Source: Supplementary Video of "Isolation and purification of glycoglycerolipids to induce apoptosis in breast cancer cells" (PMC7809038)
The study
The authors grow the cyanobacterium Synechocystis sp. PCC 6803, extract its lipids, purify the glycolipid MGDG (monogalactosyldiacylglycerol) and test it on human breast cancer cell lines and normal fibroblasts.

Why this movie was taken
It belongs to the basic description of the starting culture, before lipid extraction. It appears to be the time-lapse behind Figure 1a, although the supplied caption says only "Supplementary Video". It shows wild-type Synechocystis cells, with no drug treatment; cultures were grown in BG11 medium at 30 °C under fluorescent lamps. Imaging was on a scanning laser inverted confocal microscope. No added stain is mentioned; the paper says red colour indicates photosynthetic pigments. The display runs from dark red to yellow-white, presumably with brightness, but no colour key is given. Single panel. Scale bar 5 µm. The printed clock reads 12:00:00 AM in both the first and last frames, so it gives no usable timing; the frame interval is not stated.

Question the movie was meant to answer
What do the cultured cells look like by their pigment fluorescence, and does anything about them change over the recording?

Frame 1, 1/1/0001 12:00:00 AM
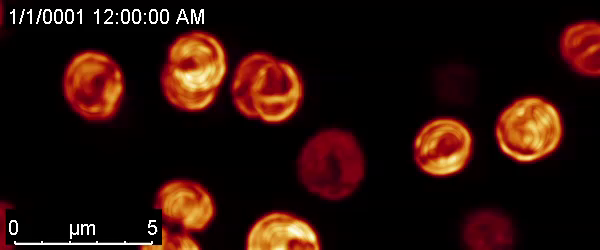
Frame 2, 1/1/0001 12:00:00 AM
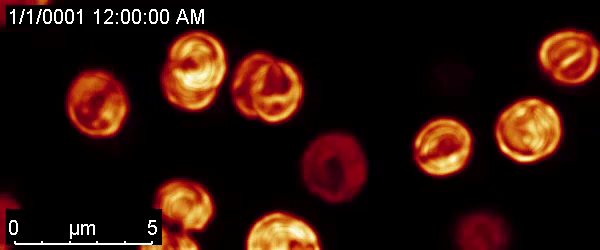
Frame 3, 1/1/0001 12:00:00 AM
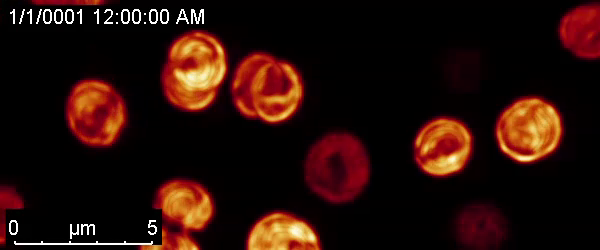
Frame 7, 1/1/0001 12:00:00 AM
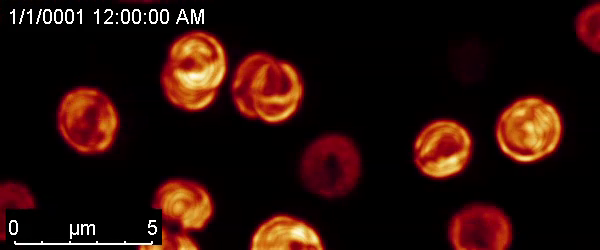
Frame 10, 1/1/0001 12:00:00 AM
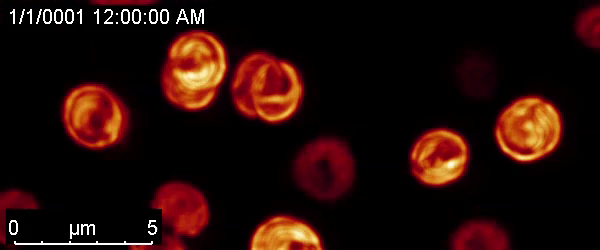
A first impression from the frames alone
A wandering cell keeps its in-plane heading and returns toward its start, as if on a soft tether. Seen: the cell moves in steps of about 0.2-0.75 µm and reverses repeatedly. It stays within a range of about 1.2 µm. The diffuse pigment patch stays mainly on the same side, the dark interior lies between it and the opposite flank, and an angular corner usually stays on the lower flank away from the patch. The fine bands change as if the cell tilts, but no large in-plane turn is obvious. Established: for a free sphere the ratio of rotational to translational diffusion is fixed by its size, whatever the frame interval. Inference: for a cell about 2 µm across, steps this large should build up an in-plane turn of tens of degrees or more over 28 frames, so the kept heading hints at restraint. Possible restraints are pili, extruded polysaccharide, a hidden partner cell or a gel-like mount. The earlier notes treat this cell as simply free. Its bounded path alone is weak evidence, because a random walk of this length could stay nearly as close.

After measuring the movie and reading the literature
A drifting microbe that turns only slowly
One loose cyanobacterium jiggled over about 1.7 micrometres while its picture turned slowly by 20 to 30 degrees, which ordinary Brownian motion can explain; a dim neighbour stays within a smaller area, a weak hint of a soft hold that cannot be tested without frame times or a control.

What cannot be tested comes first: there are no frame times, no beads or killed cells, and no distance to the glass, so no tether can be proved from this movie. The cell's kept heading is also looser than the reader thought.

The far-left cell wanders with steps of 0.03-0.78 µm over 1.65 µm in y and 0.57 µm in x, and ends 0.62 µm from its start. Its pigment patch and dark band stay recognisable, but the picture turns slowly by 20-30°. The angle measure recovers planted rotations within a degree, and the dark band agrees. The spread of angles grows with lag as a random walk does (ratio 2.87 against 3.07, p = 0.44). The path is not significantly bounded (p = 0.09-0.13).

Whether it turns too little for a free sphere depends on an assumption. With all steps thermal the expected turn is 9.7° per step and the observed is 5.7° (p = 0.002). Without the four largest steps p = 0.18, and from the quieter axis p = 0.46. A nearby wall would favour restraint, but that factor is assumed. A toy freely rotating cell loses its pattern at a similar rate. A tether is allowed, not required.

The dim centre cell is the better lead, 1 of 2 moving cells tracked. Its spread of position levels off by three centroid methods (p = 0.019-0.031, marginal after allowing for two cells). Its polar angle also levels off (SD 4.9°, p = 0.0004-0.005). Against it, a second angle measure does not level off (SD 8.8°, p = 0.13-0.42), the noise-corrected expectation leaves the polar result at p = 0.05-0.09 in open liquid, the cell is out of focus and drifting further out, and it was chosen after the fact. So bounded position is seen; kept heading is uncertain; the cause is untested.

The source paper shows one still of this field and does not discuss motion in the passages read. Confined motion on reversible tethers is known in other bacteria (PMC5491521). Synechocystis is reported mostly not to roll when moving by pili (PMC12288463), and wild type is reported to adhere little to surfaces (PMC6755745). At most this is a new instance of known behaviour. Frame times, beads and pilus-less or killed cells, with position and angle tracked together, would decide it.

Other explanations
1. Soft restraint of the far-left cell (pili, polysaccharide, glass contact): about 25%. For: turn too small if every step is thermal or the wall is close; y/x step variance ratio 4.6. Against: angle not bounded, path not significantly bounded.
2. Soft restraint of the dim centre cell (a separate cell, so not exclusive): about 45%. For: position plateau survives three centroid methods (p 0.019-0.031); polar angle plateau. Against: picked after the fact, 1 of 2 cells; slit angle fails; noise-corrected steps in open liquid leave even the polar SD at p = 0.05-0.09; negative step correlation in y (-0.34 to -0.45) could be centroid noise as well as a spring.
3. Active pilus twitching, in which Synechocystis mostly does not roll (PMC12288463): about 10% for the far-left cell. For: rare 0.5-0.8 µm steps. Against: no persistent direction; motility of this strain unknown.
4. Hidden partner or link to the neighbouring pair: under 10%. A rigid link is excluded, distance varies 0.6 µm.
5. Drift, repeated frames or fixed pattern: under 5%. The method sees real turning: the right cell at x = 435 turns about 35-50°.

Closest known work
Nearest: PMC5491521 (opened, passages): cocci adhering to glass by reversible tethers show confined Brownian motion with MSD levelling off. Same: bounded jiggling. Differs: about tens of nm rather than hundreds, no orientation in the passages read, not cyanobacteria.
PMC12288463 (opened, passages): Synechocystis mostly do not roll during pilus movement. Same: heading kept while translating. Differs: active movement on a surface.
PMC4758948 (opened, passages), the reference cited for that: moving cells imaged by pigment fluorescence on agarose; my search words did not find the no-roll statement.
PMC6755745 (opened, passages): Synechocystis flocs of linked cells needing minor pilins; also says wild type adheres little to surfaces, which counts against glass tethering. No rotation tracking seen.
PMC5340875 (opened, passages): pilus-driven steps; no orientation seen.
Left as new: only label-free use of the pigment pattern to compare turning with wandering in a loose cell, and that is unproven here.

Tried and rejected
Bounded path as proof of a tether for the far-left cell (p 0.09-0.17). Rigid link or arc round the neighbouring pair (distance varies 0.6 µm). Shared flow: step correlations weak and of mixed sign, +0.24 and -0.35. Tilt restraint from pattern memory: toy free rotor overlaps the data. Centroid error as the source of the dim cell's plateau: plateau stays with three methods, methods differ by 0.5-0.9 px, though noise is not wholly excluded. Slit angle as confirmation of the dim cell's kept heading: failed. Inner-dipole angle of the left cell: SD 44°, discarded. Raw all-pairs rms in a check is dominated by 180° flips at frame 2 and by defocused frame 28. My first report gave the dim cell's MSD at lag 1 as 0.066 and about 0.26 µm per step; those included frame 28 and are replaced by 0.047 and 0.22.

